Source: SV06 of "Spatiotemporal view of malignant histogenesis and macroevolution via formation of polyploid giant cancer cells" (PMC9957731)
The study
The authors grow organoids from patient-derived high-grade serous carcinoma cells (line MDA-HGSC-2414) and use long-term live imaging to follow membranes and nuclei of polyploid giant cancer cells (PGCCs), very large cells with increased DNA content.

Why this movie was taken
It follows PGCCs and PGCC-containing organoids for days. LCK-GFP marks cell membrane; H2B-mCherry marks nuclei/chromatin. There are two sections, each with three columns and two rows (two focal planes). Section 1 (Z-slices 4 and 5; scale bar 50 µm) follows a PGCC with one giant nucleus: merge (membrane grey, nuclei magenta), colour-coded H2B-mCherry, colour-coded LCK-GFP. Section 2 (Z-slices 1 and 2; bar 25 µm) follows two neighbouring PGCC organoids and a small non-PGCC cell: merge, colour-coded H2B-mCherry, grey LCK-GFP. Colour bars show intensity, white highest. The clock reads hours:minutes:seconds and is probably separate for each section; the meaning of the label "P2" is not stated.

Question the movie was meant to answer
How do the nucleus and membranes of a giant cell change over time, and how, if at all, do neighbouring organoids and cells interact?

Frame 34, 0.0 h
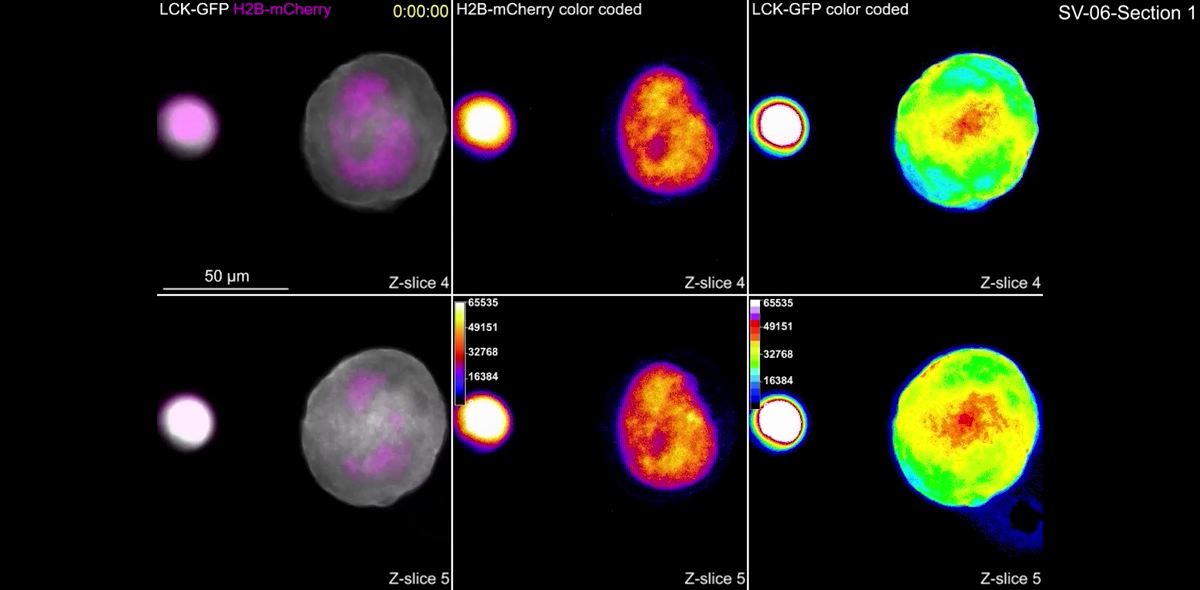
The giant cell is a single rounded, polyploid cancer cell in interphase, roughly 55–60 µm across, with one nucleus about 40 by 50 µm. In other work, PGCCs arise when cells replicate DNA without completing division, or by cell fusion; they often survive stress and can bud off smaller progeny. Here, H2B-mCherry incorporates into nucleosomes and so reports chromatin, while LCK-GFP is anchored by lipid in the plasma membrane and usually also labels Golgi and endosomal membranes through which it traffics. Following both for days tests whether this genome stays in one nucleus, fragments or divides, and whether the membrane remodels or contacts neighbours.

The chromatin is decondensed and uneven, with no mitotic chromosomes; its dim pockets are probably nucleoli or nuclear folds, and one flank of the nucleus is indented. The cell surface is smooth and continuous, without clear buds. LCK-GFP is strongest centrally, overlapping the nucleus, which suggests internal membranes lying over it or in its folds, though out-of-focus light may contribute. A small, compact round cell nearby saturates both reporters, so it may be a high expresser or a condensed, dying cell. A very faint LCK-GFP structure beside the PGCC in slice 5 could be a neighbour or a protrusion.

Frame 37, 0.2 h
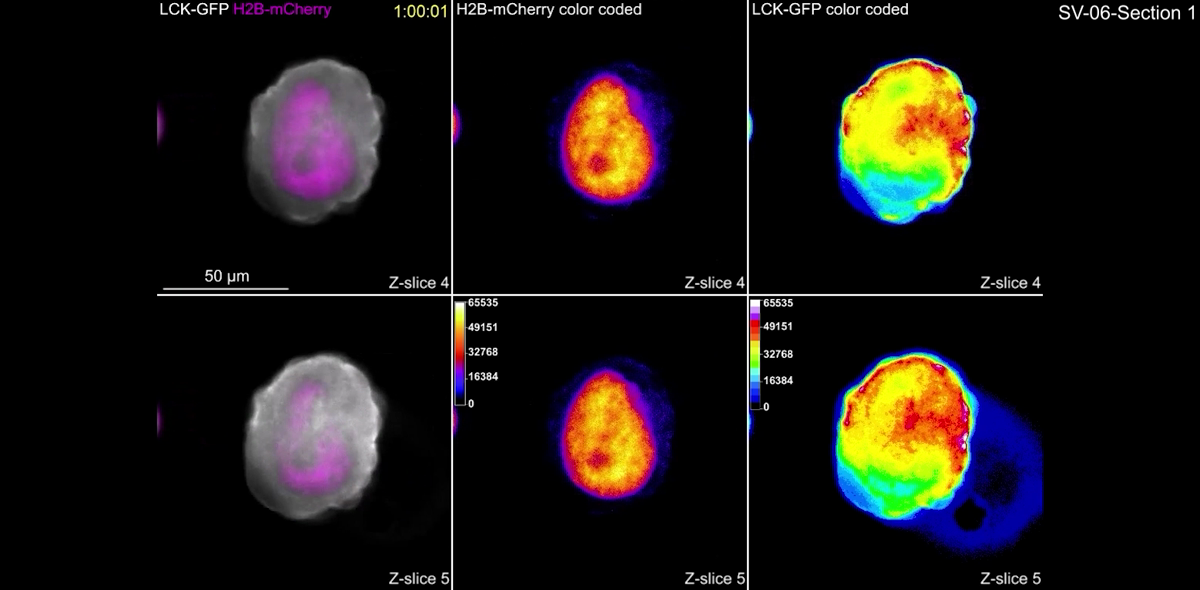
The giant cell's surface has become mechanically active while its genome stays in one interphase nucleus. Over this first hour by the clock, its nearly smooth outline becomes gently wavy by 30 minutes, then breaks into shallow lobes. LCK-GFP brightens along parts of the edge, most strongly on the lobed flank, and dims at one end. Probably actomyosin is contracting the cortex, so that membrane folds or cytoplasm pushes out as blebs. Cell rotation or early stress could also contribute.

The nucleus becomes more egg-shaped and its indentation shallows, as expected if it is deformed or turned by the moving cytoplasm. Decondensed chromatin and a persistent nucleolus-like pocket argue against mitosis or apoptotic condensation so far.

The faint structure now looks more like a separate, weakly labelled cell or organoid with dark cavities than a protrusion, although contact is uncertain. All the bodies shifted together, so this is field movement, not migration.

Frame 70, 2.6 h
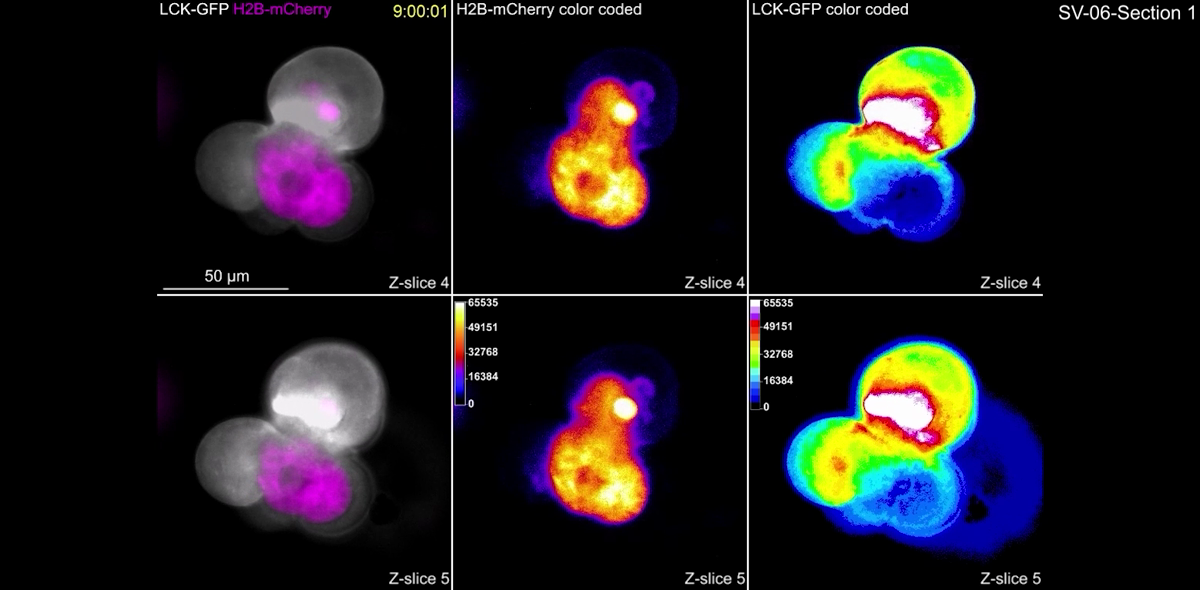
The giant cell progresses from surface blebbing to deep lobing, and its nucleus is drawn into an hourglass without any mitotic figure. By 2:30 many rounded blebs surround a notched waist; by 8:00 they have given way to a few large, smooth lobes. Probably cortical contraction drives cytoplasm through weak or detached cortex, and the smaller blebs retract or merge. The nucleus narrows at the same waist, but chromatin still bridges its two parts, so neither nuclear nor cell division is complete.

From 2:30, chromatin on one flank compacts into a saturated focus, sharply defined by 6:30, beside a small, dimmer nuclear bud. LCK-GFP accumulates next to it near the waist, probably as folded or internal membrane, while falling around the larger nuclear part, where it is excluded. Amitotic nuclear budding could explain this, but sustained blebbing, swelling lobes and focal condensation also fit early cell death. The faint neighbour changes little.

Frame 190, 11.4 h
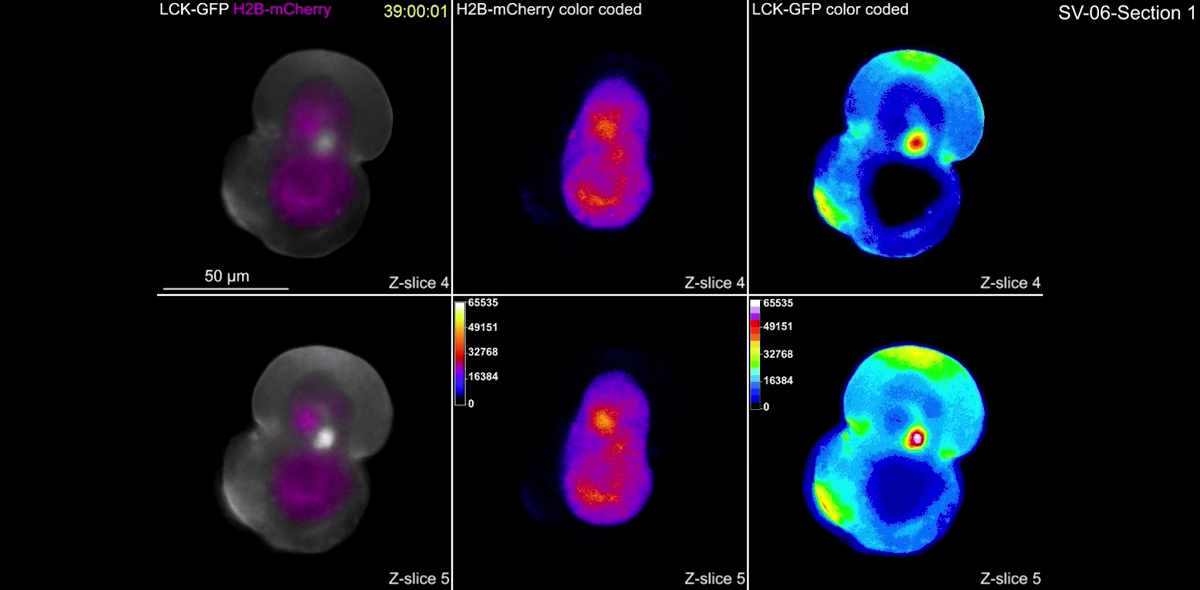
The giant cell approaches splitting in two, then reverses: its genome spreads back across the waist and cytokinesis does not finish. Between 9:00 and 19:00 its three lobes resolve into two, and most chromatin rounds up in the larger lobe, leaving a thin chromatin neck and a condensed knob in the waist. LCK-GFP gathers at the smaller lobe's far end and at the waist, probably as internal or folded membrane. Between 24:00 and 29:00 the nucleus re-expands into an elongated, weakly two-lobed body spanning both lobes and takes the knob back within its outline; a compact chromatin focus is still detectable in its smaller-lobe part at 29:00 and again at 39:00. The membrane pool disperses, leaving a compact spot by the waist that is dimmer by 39:00.

Pressure shifting between lobes could push a deformable nucleus through the waist and back. A continuous surface 30 hours later weakens my early-death reading. Summed H2B-mCherry falls by nearly half between 19:00 and 39:00, and LCK-GFP falls in parallel, so spreading of the chromatin cannot by itself explain the dimming; bleaching or reporter loss probably contributes. The faint neighbour appears on the opposite side, then fades from view, supporting a separate body.

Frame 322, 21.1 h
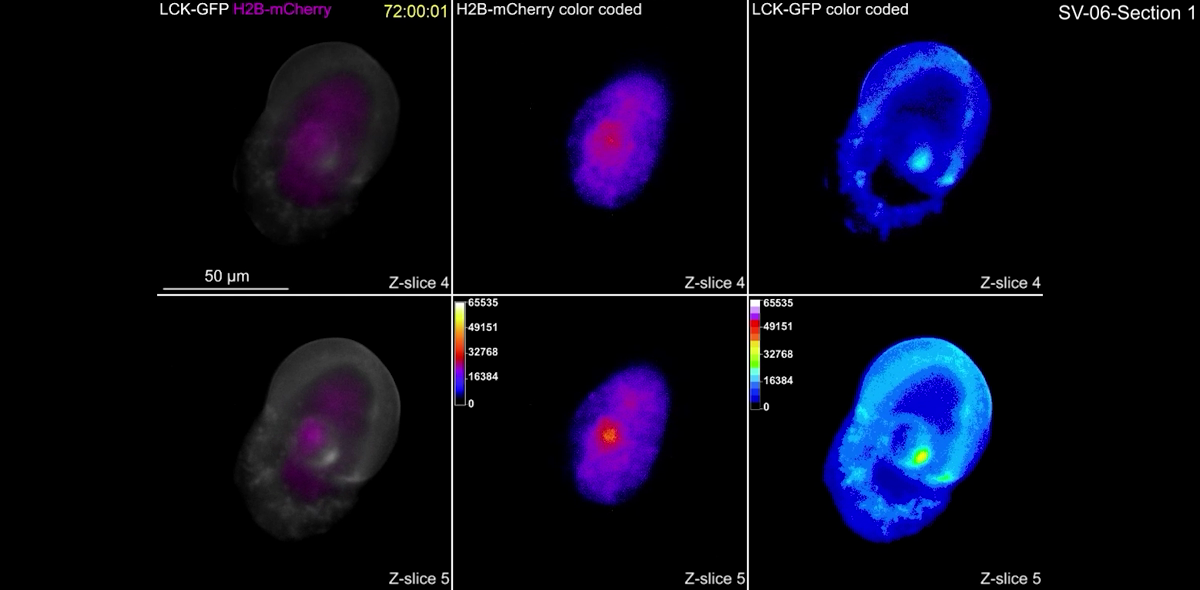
The giant cell remains a single undivided polyploid cell, but its surface becomes strongly polarised. From about 45:00 the cortex of the lobe that held most of the chromatin roughens. By 61:00 it is ragged and granular, while the opposite lobe stays smooth. Its cortical LCK-GFP patches break up and fade, including a brief one at the far pole around 50:00–56:00. Probably this lobe is forming small blebs, folds or vesicles, or is losing cortical integrity. General dimming exaggerates the gaps in slice 4.

The waist shallows and the nucleus loses most of its constriction by 61:00, becoming one tilted oval without mitotic chromosomes. This further weakens a completed-division reading and suggests that the force pinching the nucleus has relaxed.

A compact H2B-mCherry focus persists beside the LCK-GFP spot through to 72:00, probably the same chromatin that formed the earlier knob. Local LCK-GFP exclusion around it fits a nuclear bud or micronucleus. Late degeneration remains possible, but wholesale nuclear fragmentation is absent.

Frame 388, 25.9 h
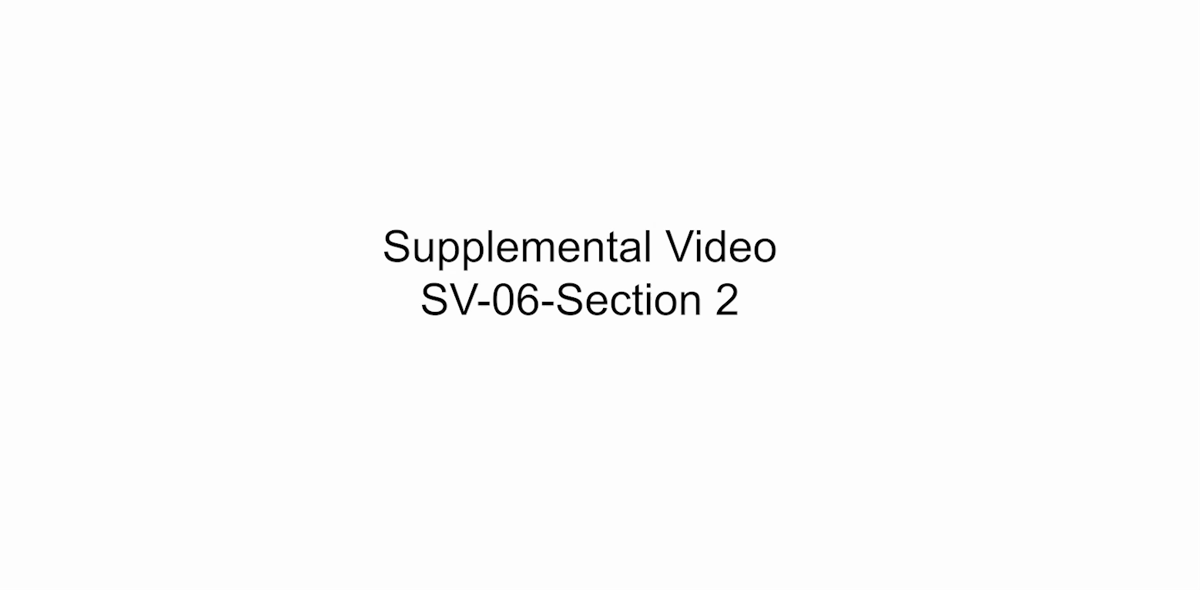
The giant cell tightens its surface waist again, but its nucleus does not pinch with it. From 72:00 to the end at 88:30 by the clock, the smooth lobe bulges over the waist and becomes angular on one side, while notches sharpen on both flanks. LCK-GFP builds up in the deeper cleft, forming a second bright patch beside the older internal spot, probably where membrane folds or vesicles crowd together. The waist relaxation I described was therefore temporary at the cell surface. Renewed cortical contraction could explain it, but so could the smooth lobe swelling against a stiffer or failing ragged lobe, whose LCK-GFP keeps thinning.

One oval nucleus still spans both lobes, without mitotic chromosomes; its H2B-mCherry focus persists, somewhat dimmer. Section 1 thus ends without visible completion of nuclear or cell division, although late degeneration of the ragged lobe remains possible. The title card introduces different organoids, so their behaviour cannot be read as this cell's continuation.

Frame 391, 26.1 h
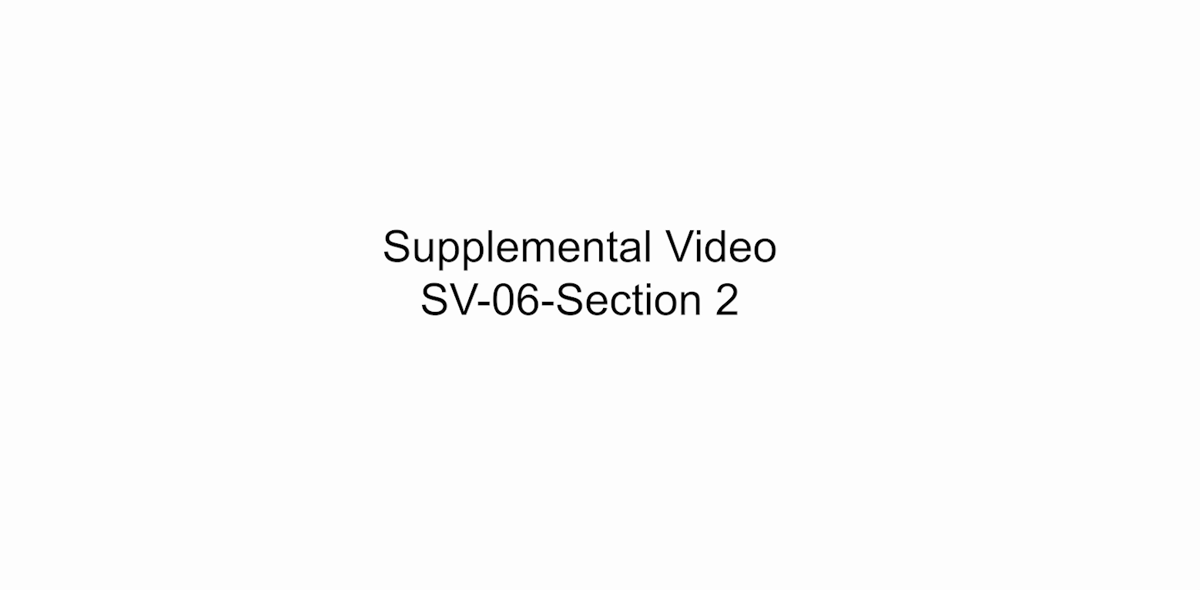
No cells are visible in this interval, only the Section 2 title card, so it gives no evidence about the organoids and does not extend the first giant cell's record. That cell's fate stays open: it was last seen undivided, with one interphase nucleus.

The next section can test what a single cell could not: whether neighbouring PGCC organoids merely touch or actually exchange or merge contents. LCK-GFP that stays continuous between them would favour separate cells pressed together or adhering. Loss of that boundary, with H2B-mCherry nuclei coming to share one membrane outline, would favour fusion or engulfment, although overlap in depth could mimic either, so both focal planes matter.

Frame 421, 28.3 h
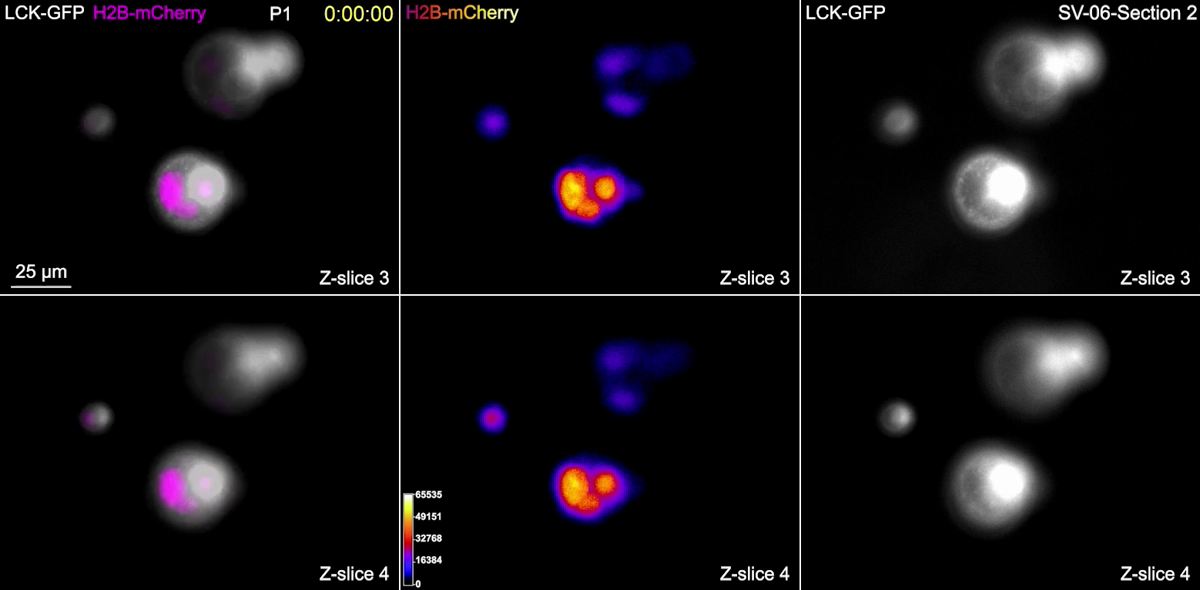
Section 2's clock starts at zero with two separate PGCC organoids and a small cell about 13 µm across, all apart in both planes, so neither fusion nor transfer is under way between them. The dark gap between the organoids is roughly 13 µm.

The lower organoid, about 35 µm wide, already holds at least two chromatin masses. A bulky, curved mass lies against one flank, and a rounder one sits within a compact, LCK-GFP-saturated body. This could be an enclosed or closely apposed cell indenting its host's nucleus, as in entosis, or one multinucleated cell with a dense internal membrane pool; saturation and depth overlap hide any boundary. LCK-GFP puncta around the rest suggest vesicles or surface folds.

The upper organoid has a large, dim lobe joined to a smaller, LCK-GFP-rich one, with two or three weak H2B-mCherry patches. It may be budding or contain several cells. Weak H2B-mCherry probably reflects low expression or poor focus, so it does not measure DNA content.

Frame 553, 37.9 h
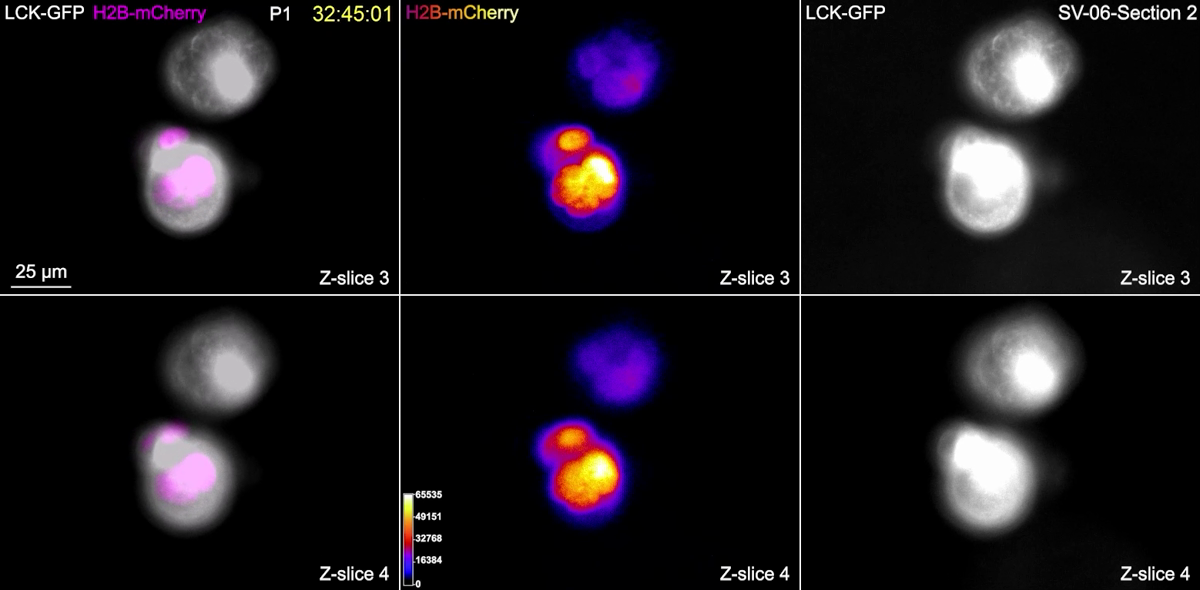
The small cell approaches the lower PGCC organoid and joins its surface, making this section's first clear association. It stays apart through 21:45, with LCK-GFP capped on its organoid-facing side and chromatin opposite, closes in by 27:15, and by 32:45 appears as a dim H2B-mCherry bulge on the organoid's flank. Migration or matrix-mediated pulling could explain this. A faint LCK-GFP rim still surrounds its nucleus in the deeper slice, so adhesion is the minimal reading, although saturation beside it leaves engulfment open.

Inside the organoid, the rounder nucleus in the LCK-GFP-saturated body probably condenses. It saturates in H2B-mCherry by about 7:00, then shrinks from roughly 9 µm across to a smooth sphere of about 5 µm by 19:00–22:00, beside a larger mass that stays decondensed. A dying inner cell fits, as in entosis, where death inside the host is frequent (PMC10907354); a pyknotic nucleus of one multinucleated cell also fits, and crowding makes its path uncertain around 10:00. The remaining chromatin draws into one lobed mass. The patch on the flank is not the arriving cell's nucleus: it emerged by 10:45, while that cell was still separate, so it is a nuclear bud or a daughter or resident cell.

The upper organoid absorbs its smaller lobe and rounds up, which argues against completed budding, and the gap between organoids narrows to a few micrometres without visible merging.

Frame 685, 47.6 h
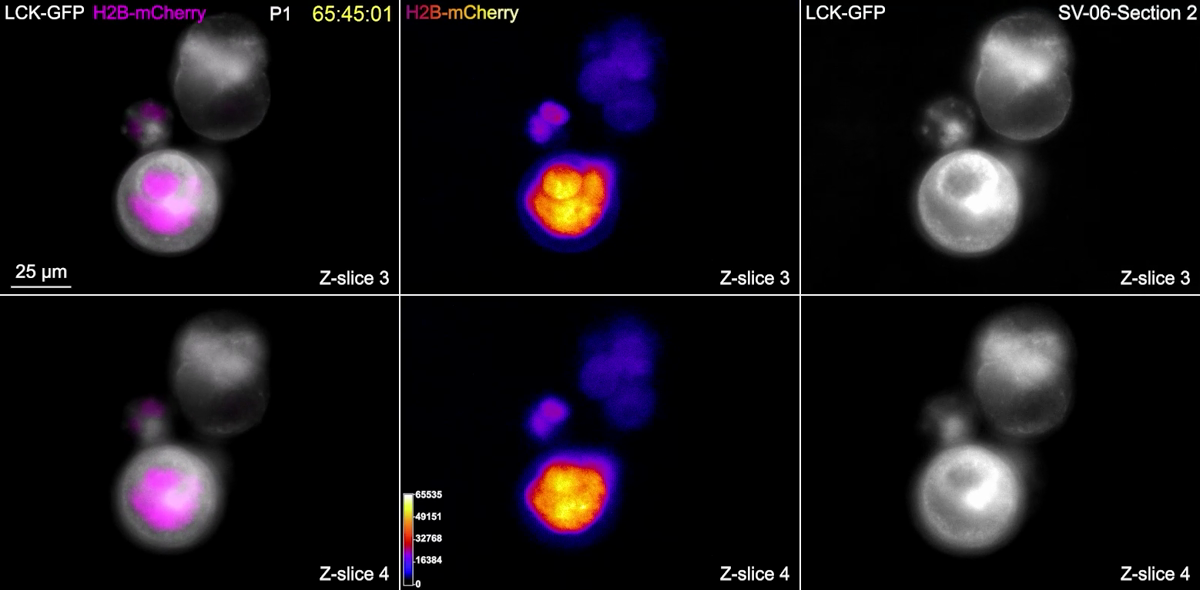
The lower PGCC organoid passes through an abnormal mitosis, followed by the small cell's ordinary one. Its lobed chromatin is decondensed at 40:15, condensed by 40:45, and from 41:15 to 42:45 forms a branched, three-armed plate, which suggests a multipolar spindle. By 43:45 the chromatin has decondensed into one large and at least two smaller masses, and LCK-GFP marks deep lobes. These merge back into a sphere about 40 µm wide by 49:15, so cytokinesis probably failed at least partly, leaving several nuclei together. Polyploid cells in other cancers also divide multipolarly (PMC6721694). The compact saturated focus takes no part.

The nucleus on the flank stays decondensed throughout, so it probably belongs to a separate cell. Between 46:45 and 48:15 it seems to sink under the organoid's cortex and become the round nucleus nested against the larger, curved mass. That would fit entosis, though a rebuilt mitotic nucleus or overlap in depth could look the same.

The small cell is distinguishable again from 41:45 by its weak H2B-mCherry and LCK-GFP rim, so it probably adhered without fusing, although it was hidden for several hours before. It has a metaphase plate at 54:45, separated chromatids by 55:15 and an LCK-GFP partition between two nuclei by 55:45; the daughters stay paired at 65:45.

The upper organoid becomes two-lobed again, with a dispersing LCK-GFP pool, and shows no merging or clear mitotic figure.

